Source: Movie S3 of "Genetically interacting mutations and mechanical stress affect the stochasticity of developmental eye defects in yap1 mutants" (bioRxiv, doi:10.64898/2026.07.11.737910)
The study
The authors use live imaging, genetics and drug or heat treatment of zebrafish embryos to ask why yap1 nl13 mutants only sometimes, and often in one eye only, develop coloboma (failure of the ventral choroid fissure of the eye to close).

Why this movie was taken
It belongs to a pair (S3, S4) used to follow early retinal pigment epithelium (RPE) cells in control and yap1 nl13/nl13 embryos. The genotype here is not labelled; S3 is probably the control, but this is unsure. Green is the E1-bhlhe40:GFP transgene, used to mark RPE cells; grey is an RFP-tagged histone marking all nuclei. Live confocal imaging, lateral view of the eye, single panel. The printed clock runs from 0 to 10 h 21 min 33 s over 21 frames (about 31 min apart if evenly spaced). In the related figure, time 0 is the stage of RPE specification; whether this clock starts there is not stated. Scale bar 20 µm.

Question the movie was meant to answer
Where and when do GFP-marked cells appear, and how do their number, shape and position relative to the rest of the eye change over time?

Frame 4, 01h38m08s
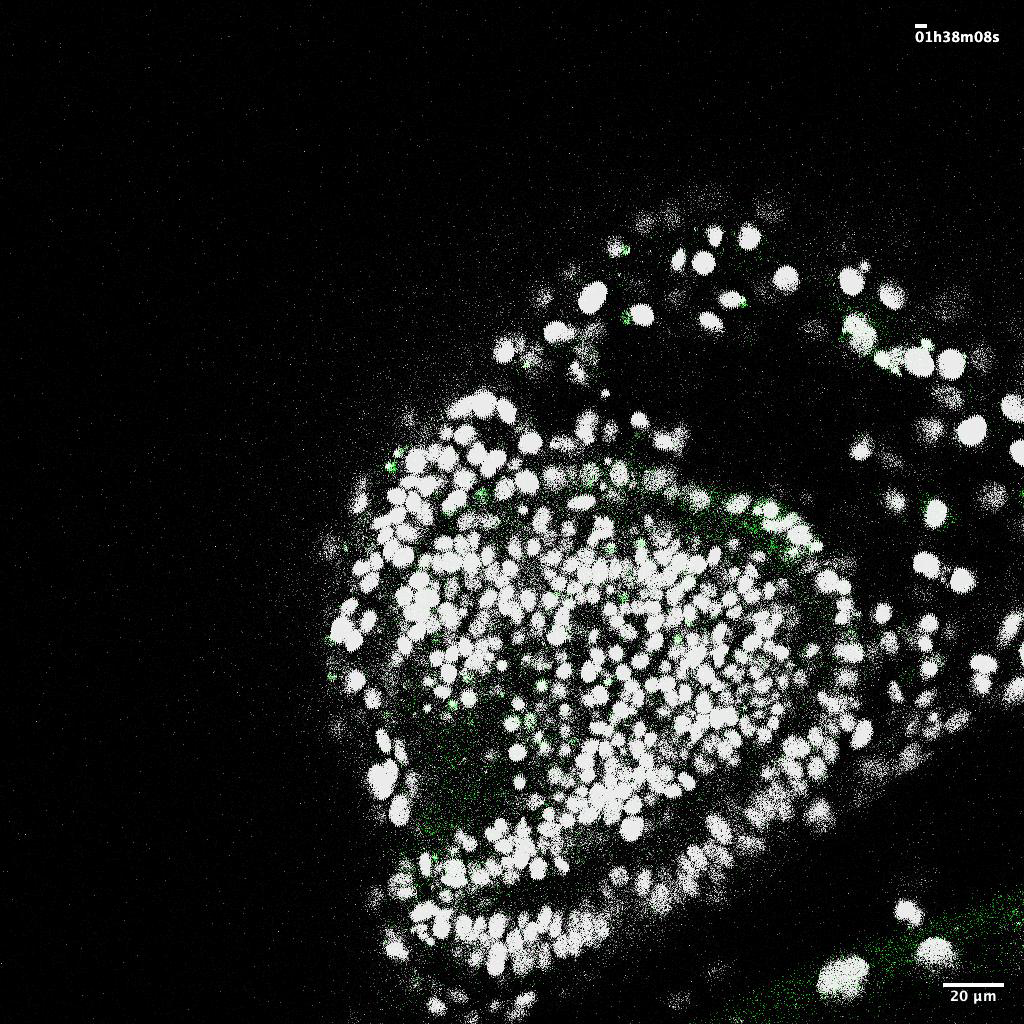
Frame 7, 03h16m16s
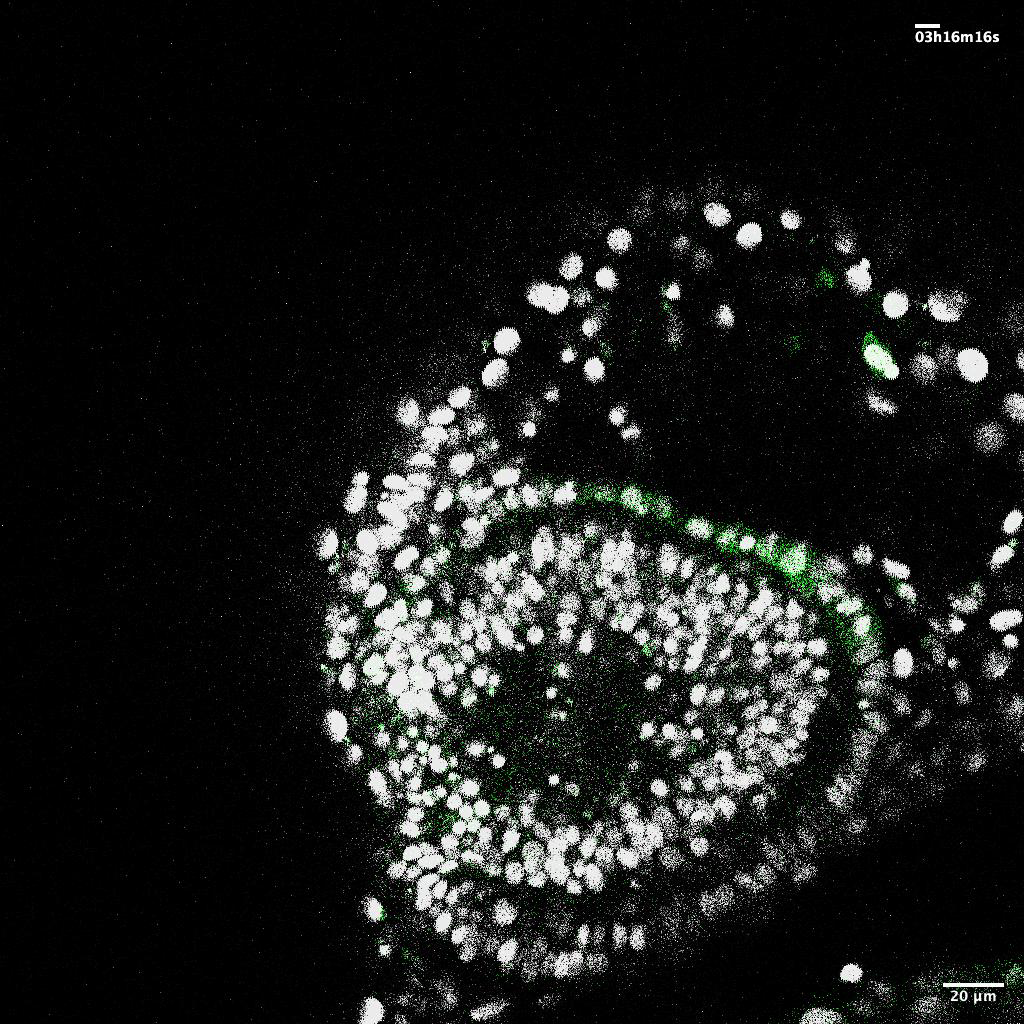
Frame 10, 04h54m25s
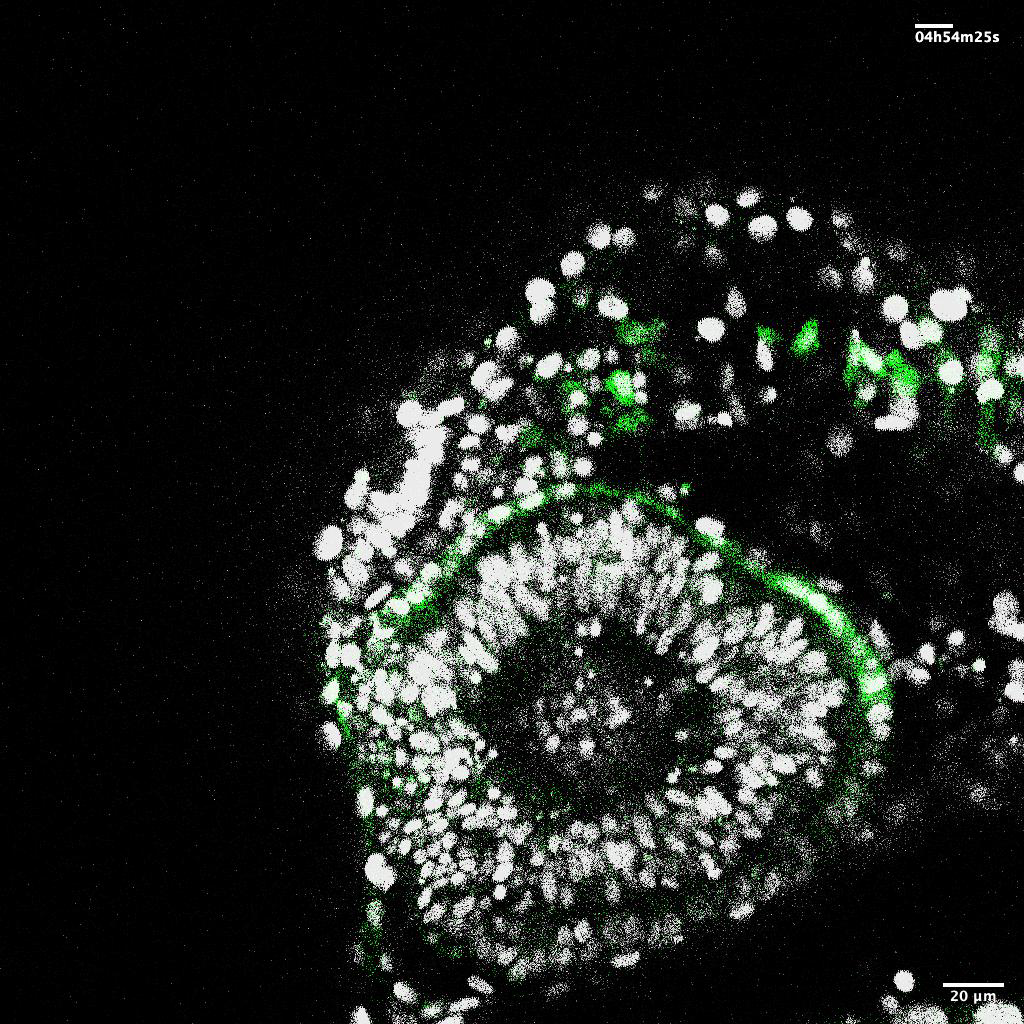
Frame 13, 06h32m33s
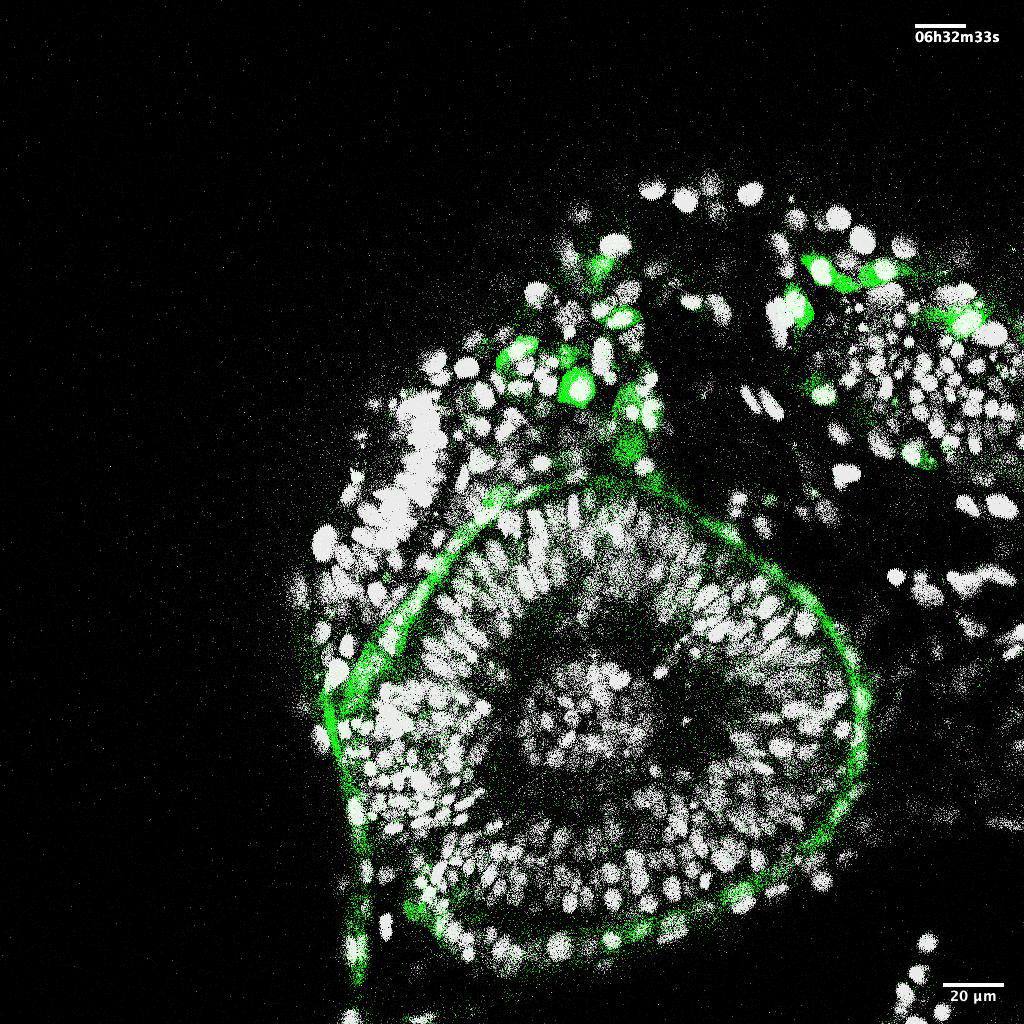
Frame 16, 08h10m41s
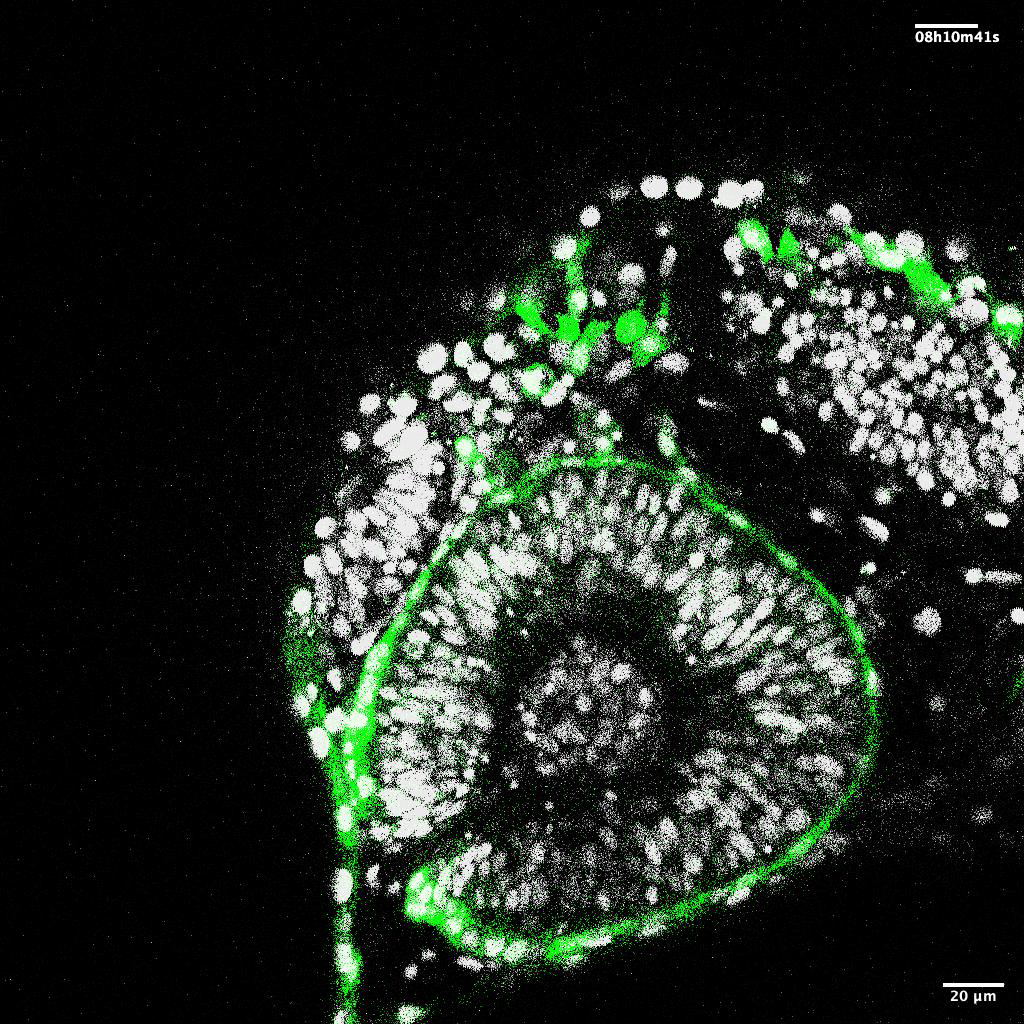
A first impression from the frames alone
Ventral outer layer loosens into a row of spaced nuclei before clear reporter signal appears there. In frames 1-8 the ventral outer layer is a tall, packed palisade of elongated, GFP-negative nuclei. By frames 10-12 the same place holds a dim row of more widely spaced nuclei, set apart from the retina. Clear labelling appears there only at about frame 13 and then becomes continuous. If these are the same cells, thinning preceded reporter signal, the reverse of specify-then-flatten-then-spread seen dorsally. They could be late-specified RPE, outer-layer cells remaining after others moved round the rim, or stretched neighbours later replaced by incoming RPE. This matters for yap1: a ventral RPE gap could come from failed local recruitment rather than from too few dorsal progenitors.

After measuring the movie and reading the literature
Lower eye layer thins as pigment sheet arrives
In one fish-eye movie, a tall unlabelled layer under the eye becomes a single row of nuclei about an hour or two before the pigment-cell label covers it; this fits the known exit of retina cells and arrival of the pigment sheet, but the movie cannot show whether the same cells stayed.

The key test could not be passed: nuclei 33 minutes apart in a single plane cannot be followed. Profile matching clearly beat its null in 1 of 8 frame pairs. So this movie cannot say whether the spaced ventral nuclei are the old palisade cells, the future RPE, or neighbours.

What is seen, in one eye: a tall unlabelled palisade (frames 3-5) becomes a dim single row (9-11), then is covered with GFP (13-15). The loosening is weaker and earlier than described. Nuclei along 88 µm fall from 18-22 to 17 by frame 7, and only to 15 by frames 10-13. Dimming, too, dates from frame 7, which suggests a depth or cutting effect. GFP is detectable from frames 11-12, not 13, and runs from posterior to ventral.

"Thin first, label later" is not established, nor excluded. In its favour, the nuclear layer goes from about 10 to 7-9 µm before GFP is detected, and the first GFP at ventral angles is 17-22 px thick against 31-32 px at the posterior front. Against it, the membrane movie S1 shows cuboidal, dimly labelled cells at the ventral front, ahead of a flat bright sheet, and one labelled cell ahead of it is columnar. Segmentation of S1 found 4 of 96 unlabelled outlines flat and 51 of 80 dim ones cuboidal or taller, but it recognised only 8 of 66 bright outlines as flat, so this test is weak. No thin unlabelled row appears in 2 of 2 comparable movies, though their planes differ.

The likeliest account, about 0.7, is ordinary: cells bound for the retina leave round the rim as RPE spreads in. That mechanism is taken from published work, not shown here. Photoconversion put the origin of the whole RPE in dorso-medial cells (PMC8530511), and ventral outer cells have been tracked over the ventral rim (PMC6395882).

The source paper shows the palisade, the shape sequence and the spread, but not this row (Figs 2, 3, 5, S3). It reports mutant RPE enclosing the eye before a later rupture. The idea that poor ventral RPE generation causes yap coloboma dates from 2015 (PMC4582179). This movie has no labelled genotype and adds no evidence on it.

What remains is small: GFP patches ahead of the sheet in S3 and S1, which may be local onset, cells crossing the plane, or known transient GFP in retinal progenitors.

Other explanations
1. Same ventral cells thin, then switch on GFP, about 0.15. For: nuclear layer 10 to 7-9 µm before detectable GFP; thinner GFP at ventral onset (b above); patches ahead of the front. Against: Kaede fate map; in S1 a GFP-positive cell ahead of the front was columnar (1 cell, frame 23: 11 µm high, 8 µm wide); weak early GFP may be clipped. Not excluded.
2. Plane or depth effect alone, about 0.1. For: lens and cup enter the plane over frames 7-10, outer-layer brightness halves by frame 7. Against: no abrupt shift. Probably contributes to the best account as well. A z-stack would test it; only one plane is supplied.
3. Row entirely outside the eye epithelium, about 0.05. For: 7 and 4 nuclei outside the GFP ridge in frames 13-14. Against: 6 and 6 lie on it. Partial contamination by mesenchyme is likely but has no marker here.

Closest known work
Nearest: PMC6395882 (opened; 2019): lateral view, nuclei and membranes; ventral temporal outer cells flow over the ventral rim to the retina, leaving flat RPE cells in the outer layer. Same place and process; no RPE reporter in the passages read.
PMC8530511 (opened; 2021): same transgene; GFP spreads posteriorly and ventrally, onset then flattening, all RPE from dorso-medial cells, faint transient GFP in some retinal progenitors.
PMC4337729 (opened): most lens-averted epithelium flows into retina; a small patch flattens as RPE.
PMC6207792 (opened): review of the shape sequence. PMC8116109 (opened): RPE spread needs retina-RPE signalling.
PMC4582179 (opened; 2015): ventral RPE deficits in yap nl13 and the suggestion that compromised ventral RPE generation causes coloboma, so the yap1 idea is in print.
Abstract only: PMC7215994, PMC13015408.
Left as new: only a description of a brief sparse row before GFP in one eye, and unexplained GFP patches ahead of the sheet.

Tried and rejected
Nuclear tracking by arc-profile correlation: failed. Membrane segmentation of S1 outer cells, GFP against shape: positive control weak (8 of 66 bright cells scored flat), so not decisive. GFP thickness at onset: near threshold in S1; in S3 it partly favours the rival. My earlier statement that ventral S3 cells are as thick at GFP onset as the posterior front is withdrawn: the 7-8 µm was nuclear-layer FWHM, not GFP thickness. Fixed-threshold front position failed in frames 14-16 and was replaced by binned contrast. Global drift or splice: none found. S2 as mutant comparison: different plane, no conclusion.

